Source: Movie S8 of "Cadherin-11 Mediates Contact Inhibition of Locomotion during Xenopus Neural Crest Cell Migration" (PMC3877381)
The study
The authors alter cadherin-11 (Xcad-11), a cell-cell adhesion molecule, in Xenopus laevis embryos and study how cranial neural crest cells migrate in embryos and how they behave in culture when they meet each other.

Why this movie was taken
It is one of a series of confrontation assays, in which two pieces of neural crest tissue (explants) are cultured side by side. The green explant is wildtype, labelled with membrane marker GAP43-GFP. The red explant carries GAP43-mcherry and was coinjected with a morpholino that depletes Xcad-11 plus RNA for full-length Xcad-11, to put the protein back. Yellow marks where red and green overlap. Single panel, spinning disc confocal microscope, 10x objective. The caption gives one image every three minutes; the printed clock runs from 0 to about 8 h 37 min, which over 138 frames suggests nearer 3.8 min per frame. Scale bar 50 µm.

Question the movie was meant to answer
How do the two explants behave where they meet, and how much do they overlap over time?

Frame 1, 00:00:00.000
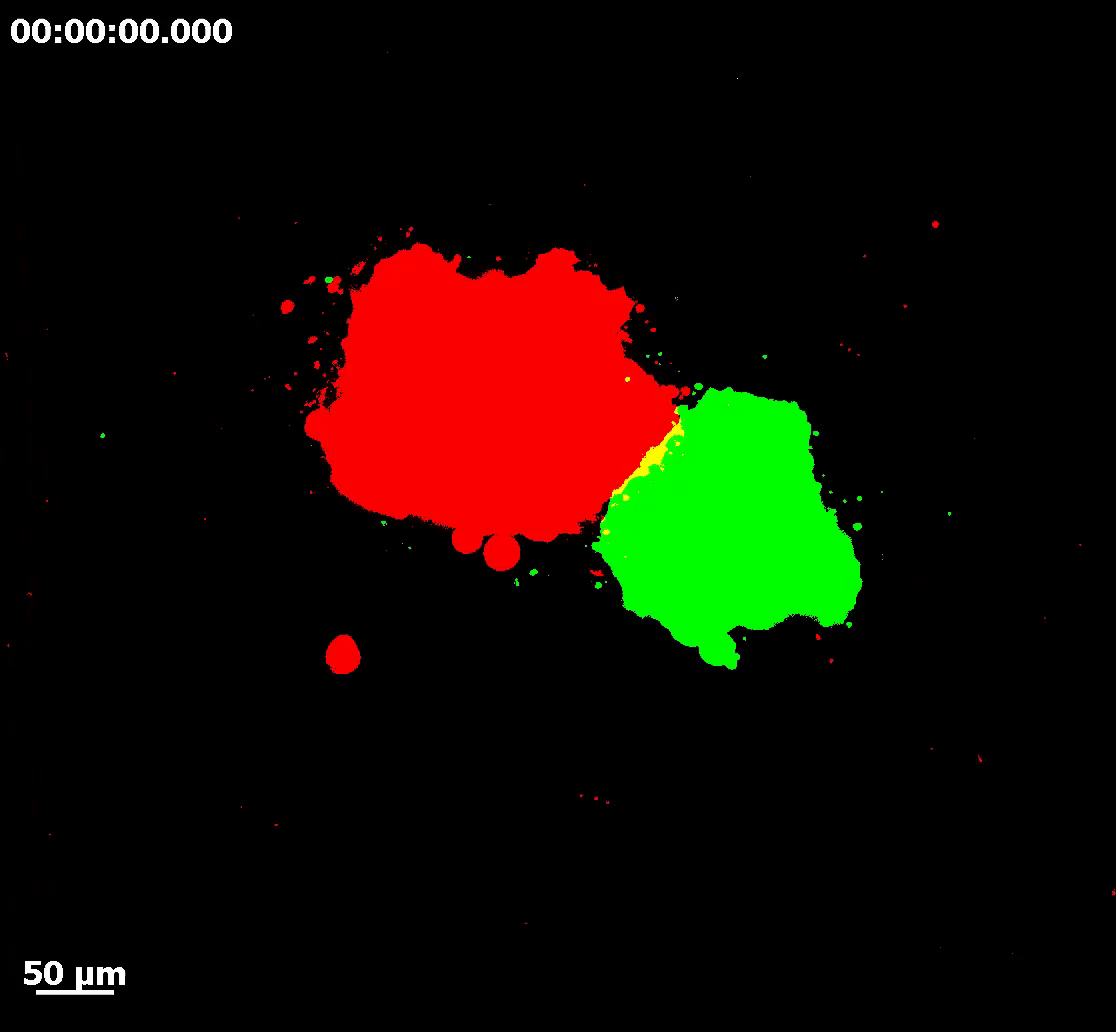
Two pieces of Xenopus cranial neural crest, each a cohesive sheet of migratory cells, have been set side by side and are just touching. In culture, crest cells are known to spread on matrix (probably fibronectin here) by extending lamellipodia and filopodia from their free edges. When two cells collide, contact inhibition of locomotion normally makes them withdraw protrusions at the contact, repolarise and move away, so wildtype explants tend not to invade each other. Cadherins help cells sense that contact, and cadherin-11 is also linked to protrusion formation. The GAP43-GFP explant is wildtype; the GAP43-mCherry explant lost Xcad-11 to a morpholino and regained it from injected RNA. The test is whether the restored protein lets its cells recognise wildtype neighbours and respect the border.

At this moment both explants are compact, with fairly smooth outlines and few obvious protrusions, so outward migration has barely begun. A few round cells sit on or near the rescued explant's margin, probably loosely attached or not yet spread. The markers coincide only in a strip roughly 90 µm long and at most about a cell wide, consistent with abutting edges rather than invasion, although the saturated, thresholded-looking signal hides individual cell borders.

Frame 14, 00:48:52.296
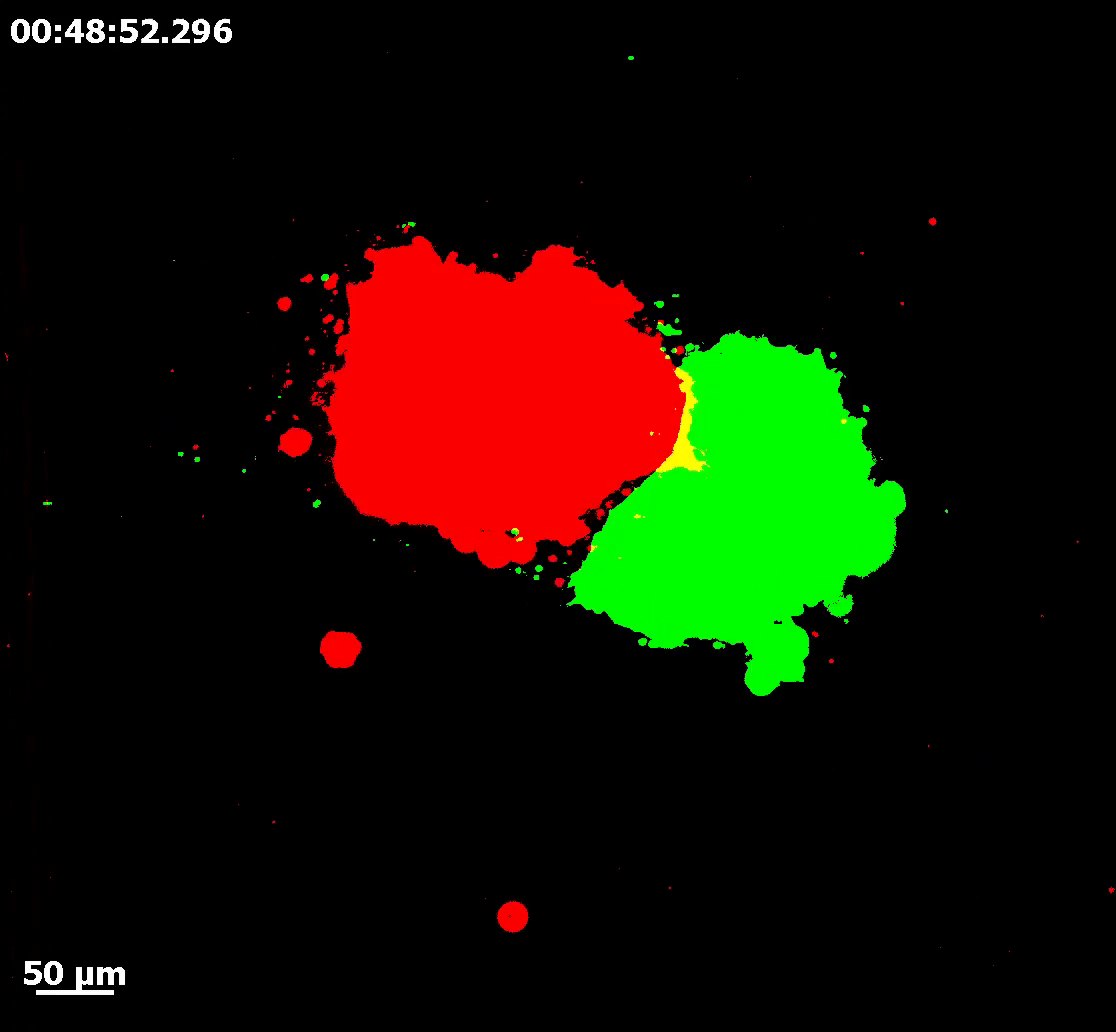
The wildtype explant has begun spreading on nearly all its free sides, while the rescued explant advances mainly beside its partner. Over about 49 minutes the GAP43-GFP sheet pushes its upper and outer margins out by roughly 25–35 µm, and its lower corner runs about 30 µm along the rescued tissue. It probably uses lamellipodia gripping the matrix, though this thresholded signal cannot resolve them. The rescued sheet's free margins stay nearly still, but its edge next to the upper border moves 20–25 µm toward the wildtype tissue, whose facing edge yields about 12 µm.

The border is therefore displaced and not just reshaped by the wildtype sheet, yet neither tissue invades. Overlap remains a narrow strip, at most about a cell wide; contact extends at its upper end while a thin gap opens at the lower end. The wildtype yielding would fit protrusion withdrawal under contact inhibition, but passive reshaping of the sheets could also produce it.

Round wildtype cells separate from the free margin by 15 minutes and later touch it again, and one round cell drifts off the rescued explant; these are probably poorly attached cells, not directed migrants.

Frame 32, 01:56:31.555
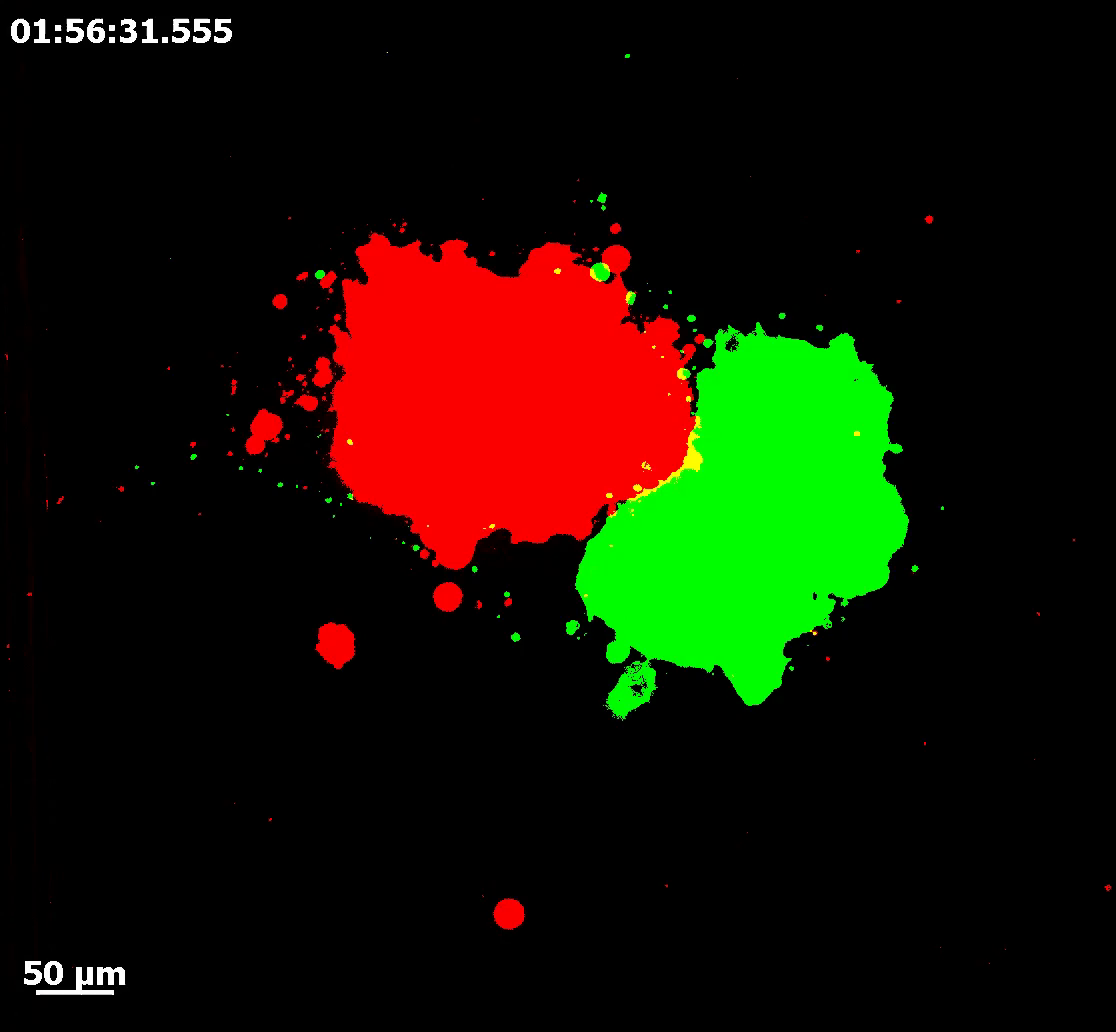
The wildtype sheet keeps remodelling its free edge and begins to shed cells, while the border holds. A cell bulges from its margin at about 1:00, is free by 1:11, then changes shape and travels some 30 µm before lying close to the sheet again. Its patchy GAP43-GFP signal is consistent with a flattened, thin cell, probably crawling on matrix. The rounded cells beside it become a tapered projection, so at least some of those I called poorly attached have probably spread. On the far side, a lobe extends until about 1:23, then partly withdraws as the flank above it advances 20–25 µm.

At the interface, contact lengthens along the formerly gapped lower end but opens at the upper end; the overlap finishes thinner, so the tissues slide against each other without mixing. A small GAP43-GFP body shifts along the rescued explant's margin and stays there, possibly a fragment. The rescued sheet barely advances, although it releases one round cell and an isolated cell changes shape.

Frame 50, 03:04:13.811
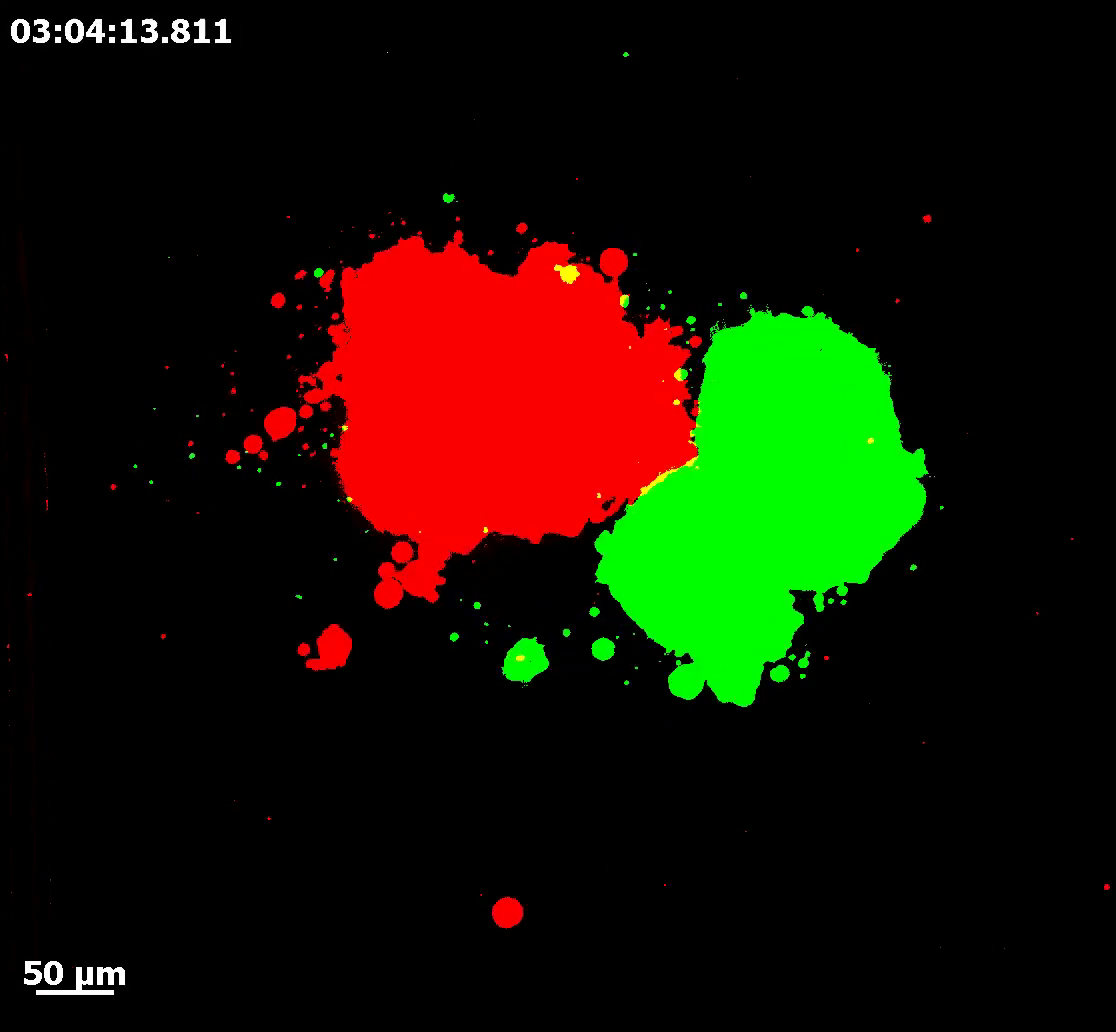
The wildtype sheet now draws away from its partner as its far side advances, and the border shortens. Cells briefly overlap more at about 2:19, in a wedge up to roughly 15 µm wide, but by 2:30 only a thin strip remains. Contact then shrinks from about 150 µm at 2:19 to about 70 µm by 2:49 as gaps open at both ends. The wildtype flank below the border recedes 15–20 µm while the opposite edge advances 20–25 µm. This coordination favours contact inhibition, although shifting of the whole sheet could also explain it. From about 2:38 cells at the sheet's lower tip round up, and small GFP bodies remain beside the retracting margin, perhaps torn-off membrane or cell fragments.

The detached wildtype cell elongates beside its sheet, then between 2:19 and 2:41 travels about 50 µm away before slowing and rounding up, confirming active migration. An mCherry speck that touched it now overlaps it, possibly captured debris.

The rescued tissue still hardly spreads; its shed round cell rejoins a marginal cluster. The GFP body on its margin becomes irregular and fully overlapping by 3:04, perhaps by adhering or being engulfed, which is not sheet invasion.

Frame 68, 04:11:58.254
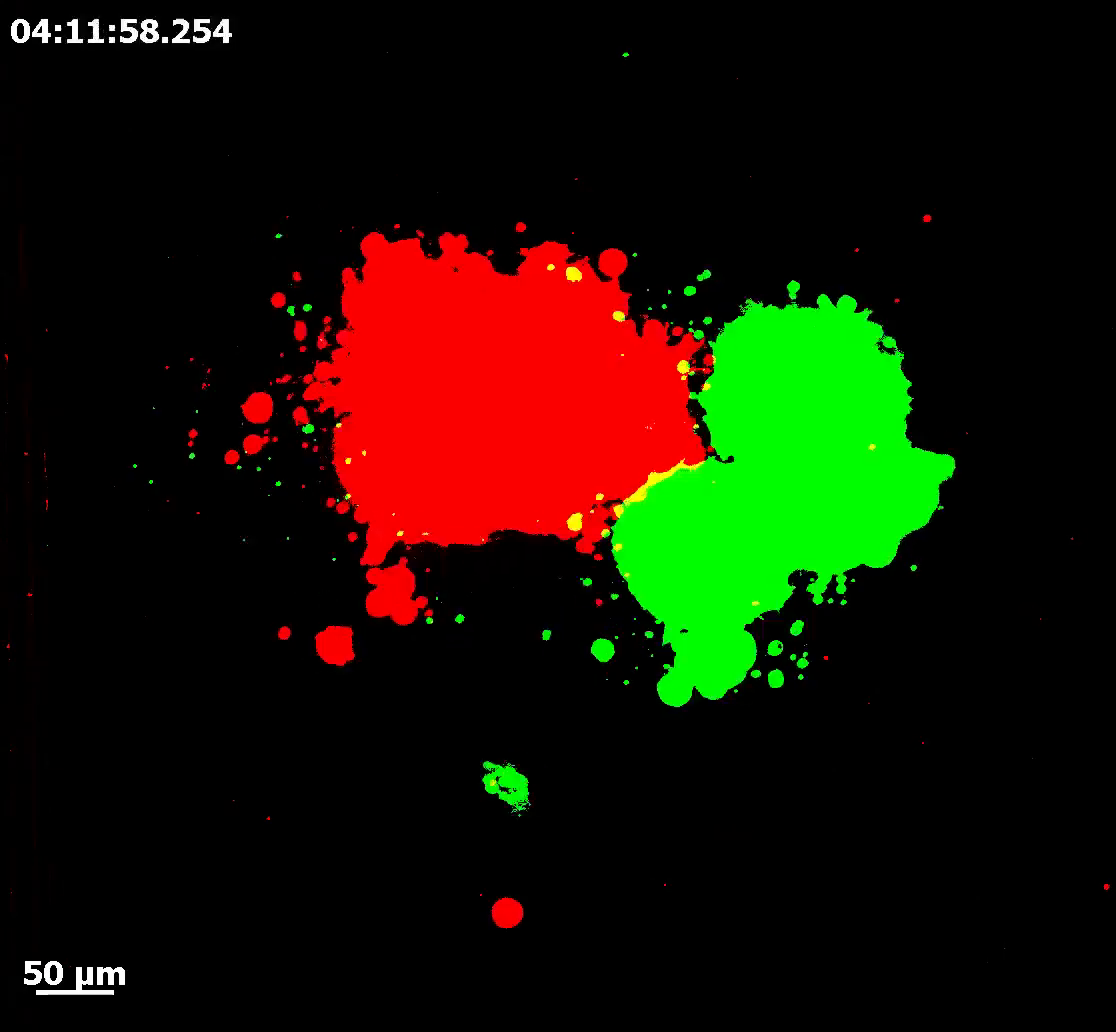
The border again tests and limits contact: rescued and wildtype cells overlap more, then withdraw to a narrow strip. At the upper border, a rescued cell bulges out by 3:15 and touches the wildtype flank for about 20 minutes with a thin overlap; by 3:41 the flank has rounded away and a gap separates them. Contact extends along the lower border by 3:26, and a patch at 3:49 reaches roughly 15 µm wide, but it thins by 4:00. Touching followed by separation in two places fits cells that still recognise each other and retract, although sheet movement could contribute. A round wildtype bulge touching the rescued corner disappears by 3:23, and a GFP body about 10 µm across sits overlapping that corner from then on, so it is probably a wildtype fragment left behind.

The wildtype sheet's far tip advances nearly 20 µm, while its lower flank facing the border recedes 10–15 µm, continuing the earlier bias away from its partner. The rescued sheet otherwise stays put, its margin more scalloped by rounded cells.

The detached wildtype cell resumes crawling, covering about 80 µm with changing, patchy shapes, fastest before 3:15. Its mCherry speck travels with it, supporting capture.

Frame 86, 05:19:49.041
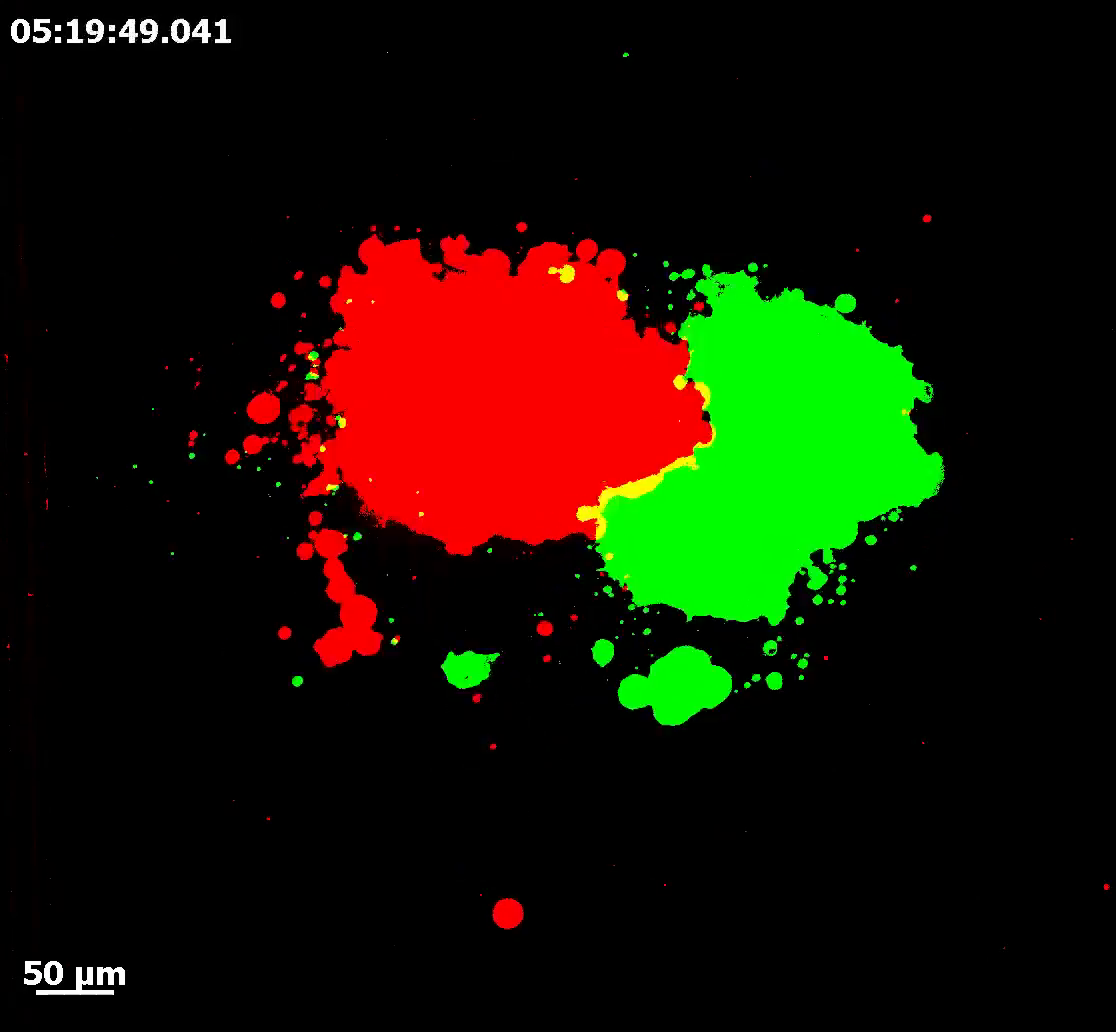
The explants re-establish contact along nearly their whole shared border, yet neither invades. The wildtype flank meets the rescued tip again near 4:27, briefly parts, and by 4:38 a round rescued cell about 15 µm across pushes into the remaining notch. Wildtype membrane overlaps its rim, covers it near 4:57, then leaves only a rim again, so this is contact with a single cell. Higher gaps close later, and by 5:19 contact has roughly doubled to about 200 µm, the longest so far, while overlap stays mostly under about 10 µm wide. Renewed contact without deepening overlap fits cells that still stop one another at collision. It also weakens my reading of sustained retreat: the wildtype sheet has reshaped back against its partner, its upper corner spreading while its lower outer flank recedes more than 25 µm.

At the wildtype sheet's lower end, a cluster narrows to a neck, briefly remains bridged, then separates by 5:08, which suggests traction has overcome cell-cell adhesion. The lone wildtype cell reverses, crawling about 80 µm back toward the explants, mostly after 4:57, and compacts. mCherry specks now trail it, so capture is less certain.

The rescued sheet's lower margin bulges only slightly, while marginal cells stretch into a chain that joins a previously separate cell.

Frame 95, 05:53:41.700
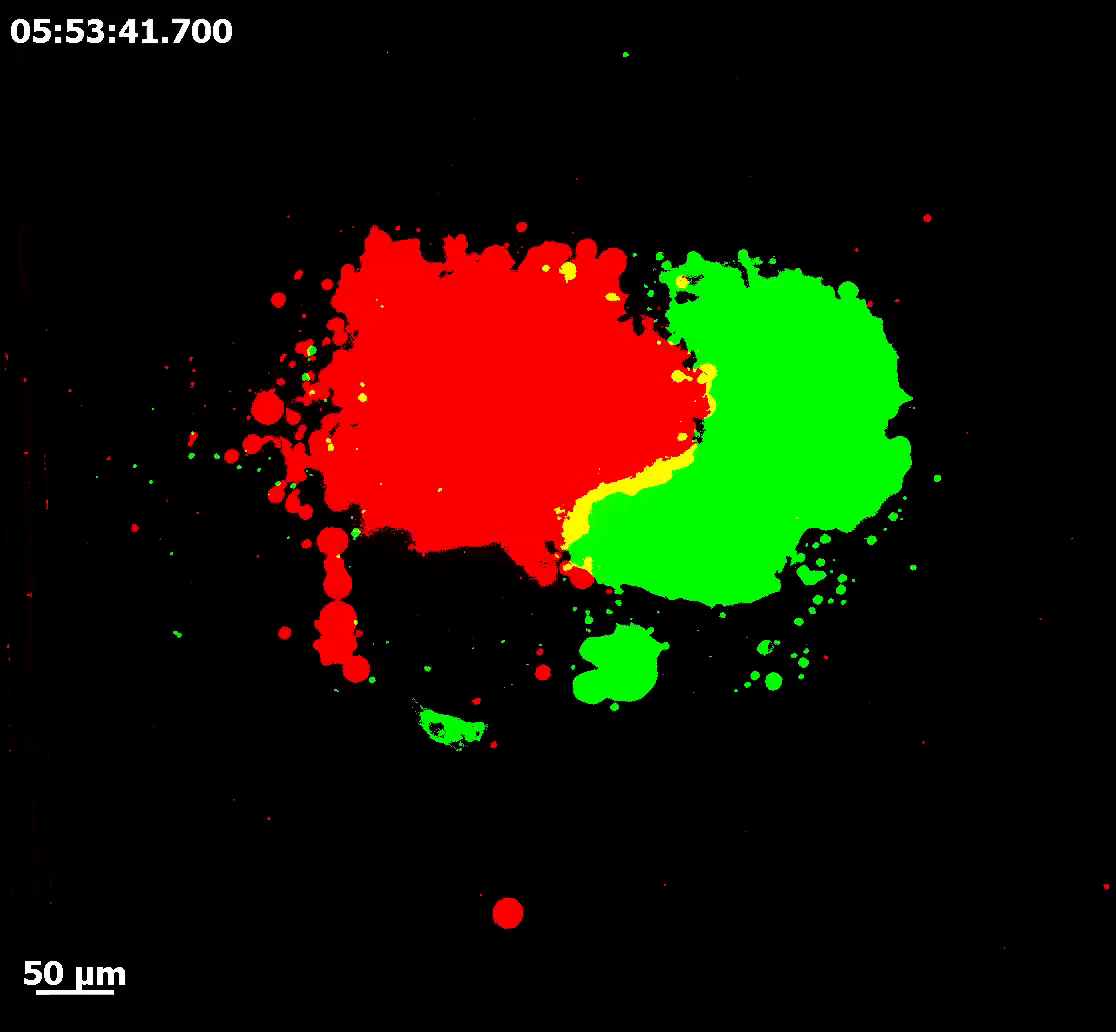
The wildtype sheet pulls its far side in and presses closer to its partner. From about 5:31 its outer tip retracts about 20 µm and its ragged lower edge rounds up, while its lower corner at the border advances roughly 20 µm along the rescued tissue. Losing grip on the outer side, with cortical and intercellular tension rounding the sheet, probably drives this; adhesion to rescued cells may help hold the border.

Overlap becomes a more continuous band, reaching about 15 µm at the lower corner. By 5:38 a small round rescued cell sits against that corner, and other cells bulge 20 µm or more from the rescued margin beside it by the end; gaps around them suggest they are loosening from their own sheet. The upper border stays thin with small gaps. The tissues thus press together without deep mixing, and this closer contact argues against simple mutual repulsion.

The detached wildtype cluster absorbs a neighbouring round cell by 5:38 and shifts about 30 µm, so its cells remain adhesive. The lone wildtype cell respreads and crawls about 40 µm away again, showing unsteady direction.

